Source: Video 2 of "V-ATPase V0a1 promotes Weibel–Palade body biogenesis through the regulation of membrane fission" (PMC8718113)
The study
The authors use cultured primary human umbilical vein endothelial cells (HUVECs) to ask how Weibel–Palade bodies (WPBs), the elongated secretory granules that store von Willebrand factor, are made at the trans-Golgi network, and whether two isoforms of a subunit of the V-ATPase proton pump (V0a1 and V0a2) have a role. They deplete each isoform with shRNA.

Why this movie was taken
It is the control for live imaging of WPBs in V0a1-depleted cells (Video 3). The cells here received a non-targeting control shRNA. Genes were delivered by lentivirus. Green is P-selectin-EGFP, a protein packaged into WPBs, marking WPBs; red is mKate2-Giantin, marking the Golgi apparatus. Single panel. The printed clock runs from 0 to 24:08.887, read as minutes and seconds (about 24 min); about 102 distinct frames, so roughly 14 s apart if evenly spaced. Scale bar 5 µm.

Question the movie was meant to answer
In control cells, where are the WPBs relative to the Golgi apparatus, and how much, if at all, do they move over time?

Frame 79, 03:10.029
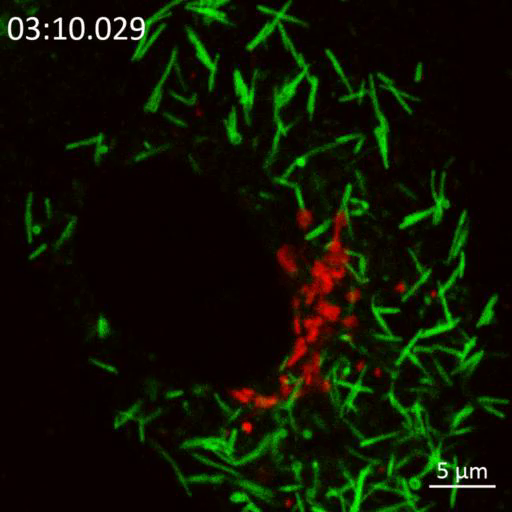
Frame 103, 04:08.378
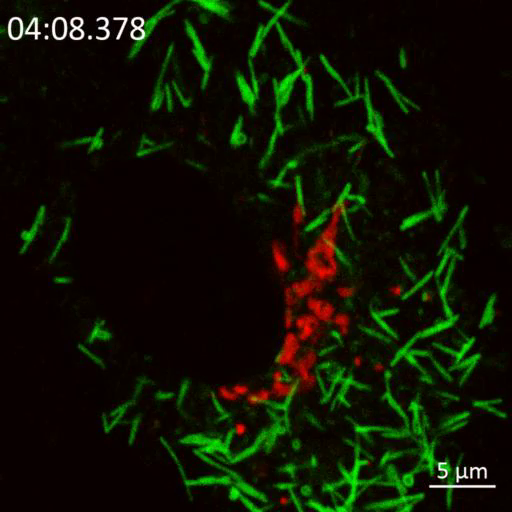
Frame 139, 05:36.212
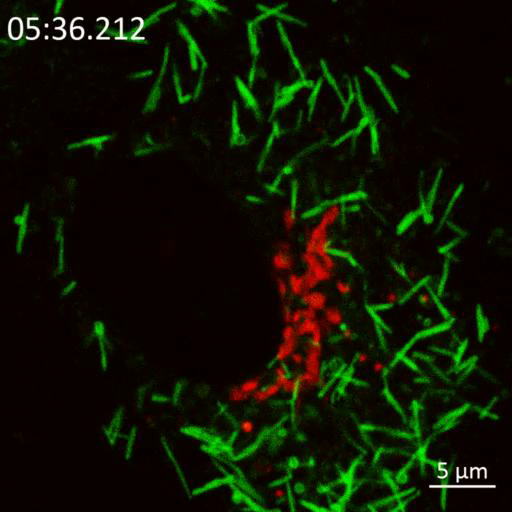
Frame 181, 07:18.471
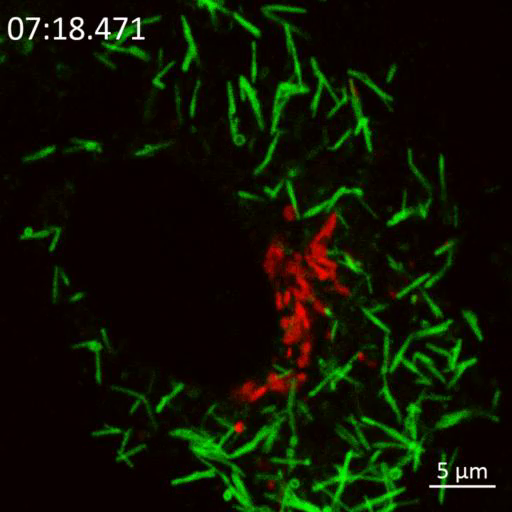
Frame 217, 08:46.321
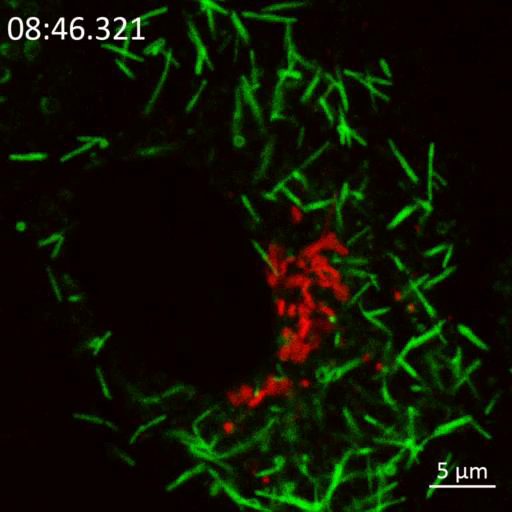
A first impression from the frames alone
A hinged pair of WPBs may stay joined at one apex for up to about 16 minutes. In the frames, two rods share a tip by about 02:40 and turn together by 03:10. The V opens near 07:18. A similar V sits in the matching place from about 10:58 to 18:32 once the shared drift is allowed for. Isolated rigid rods that touch by chance should separate sooner. Inference: this could be one granule with two VWF tubule bundles and a flexible joint, two granules joined by their membranes, or two granules held on one cytoskeletal node. The notes describe the early and later V shapes separately and did not ask whether they are the same object. Identity through the 07:18 opening is not proven.

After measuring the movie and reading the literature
One V-shaped granule unit traced for 22 minutes
In one living human endothelial cell, one V-shaped unit (two storage granules joined at a tip, or one kinked granule) could be traced for about 22 minutes, keeping a roughly 54-degree angle for the 20.7 minutes measured while it turned by about 100 degrees.

Weibel-Palade bodies (WPBs) are stiff rods filled with VWF tubules. In a crowded cell two rods often seem to touch at a tip, so a V means something only if it lasts and moves as one unit. First, the limits: this is one V in one cell, and no test available here shows whether its membrane is continuous.

The V does last. It is present at the first frame and can be traced by eye to about frame 548, roughly 22 minutes, longer than the first reader suggested. Then the short arm is no longer seen; I cannot tell defocus from separation. To frame 512 both arms could be measured in 82 of 86 images, the four failures being focus losses. The angle was 54 ± 5° while the V turned through about 100°. Arm directions correlated at 0.99, falling to 0.87 once the large early turn is left out. The fits were hand-seeded, an unseeded one failed, and the angle did range from 42 to 71°, so slight flexing remains possible. The apex-centred average is nonetheless a sharp V.

Two neighbouring rods serve as controls. The vertical rod meeting the long arm's free tip changed its angle to that arm by about 50°, parted and met it again, while the V's own angle over those frames spanned 23°. The horizontal rod hardly turned while the V swung by 77°. Against my reading, the vertical rod stayed near for about four minutes, so separate granules can stay together for some time.

Two parts of the first reading fail. There was no opening at 07:18; a third rod had met the long arm. And a freely moving hinge is not supported.

The joint's nature is inferred. A single kinked or branched granule seems likeliest (about 55%): the angle is nearly constant and a thin P-selectin process often leaves the apex, though passing rods contaminate that signal. Two granules stuck together remain a serious rival (about 33%). The arms dim separately with focus, so the joint is unresolved in depth. A second, L-shaped object kept its corner, but its angles were too rough to show rigidity.

The other two movies cannot test this. In the passages and in Figs 3 and 4, the source paper does not mention joined or V-shaped granules in control cells; its figure supplements were not opened. That WPBs bend, perhaps at breaks in their packing, is in print (PMC4022834), and a cryo-EM paper I recall on hinges could not be opened. What is left as new is one well-followed example.

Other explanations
(a) Two WPBs stably stuck tip to tip: about 33%. For: many tip contacts in this cell, one lasting about 4 min. Against: that contact changed angle by about 50° and parted. Not excluded.
(b) Two WPBs on one cytoskeletal node: about 8%. For: actin tethering and microtubule movement of WPBs are known (PMC4760305). Against: arms would be expected to swivel independently (inference). No cytoskeletal marker.
(c) Chance overlap or object swap: about 3%. Against: tracing through about 90 images and a shared turn.
(d) Cell rotation or drift: about 1%. Against: neighbouring rod did not turn with it.
(e) P-selectin-EGFP overexpression altering shape: untestable here and compatible with a-b or the main reading.

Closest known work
Nearest opened: PMC4022834: says live imaging shows WPBs 'do bend' (citing Zenner 2007), tubules are stiff and quantal packing may give flexibility; finds final length is not reached by post-budding head-on fusion. Same: bent granules with segmented contents. Left as new: one V followed for about 22 min with its angle measured (1 object).
PMC4760305 (opened): MyRIP-actin restraint of WPBs; no joined pairs in passages found. PMC8717947 (opened): homotypic WPB fusion discussed only for compound or cumulative exocytosis. PMC9167223, PMC9102599, PMC10003102 (opened): nothing relevant in the searched words.
Leads only: Berriman 2009 cryo-EM, recalled as describing hinged WPBs, could not be opened; Rondaij 2006 'Dynamics and plasticity of WPBs' seen only as a reference; Zenner 2007 not opened.

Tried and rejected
Automatic V-fit with propagated priors lost the object after about frame 254 and was discarded; replaced by hand-seeded fits checked by overlay. Scripts failed on memory or a missing file. Chance overlap, object swap and global rotation judged unlikely. The 07:18 opening rejected. A freely moving hinge not supported for this object; whether the 5° SD is flexing, tilt or fit error was not calibrated. Second L-shaped object's angles are hand-placed, with some overlays off by several pixels, and are not used as evidence for rigidity. Not run: an independent unseeded fit, a fit of frames 513-548, a census of all V shapes and contact lifetimes.

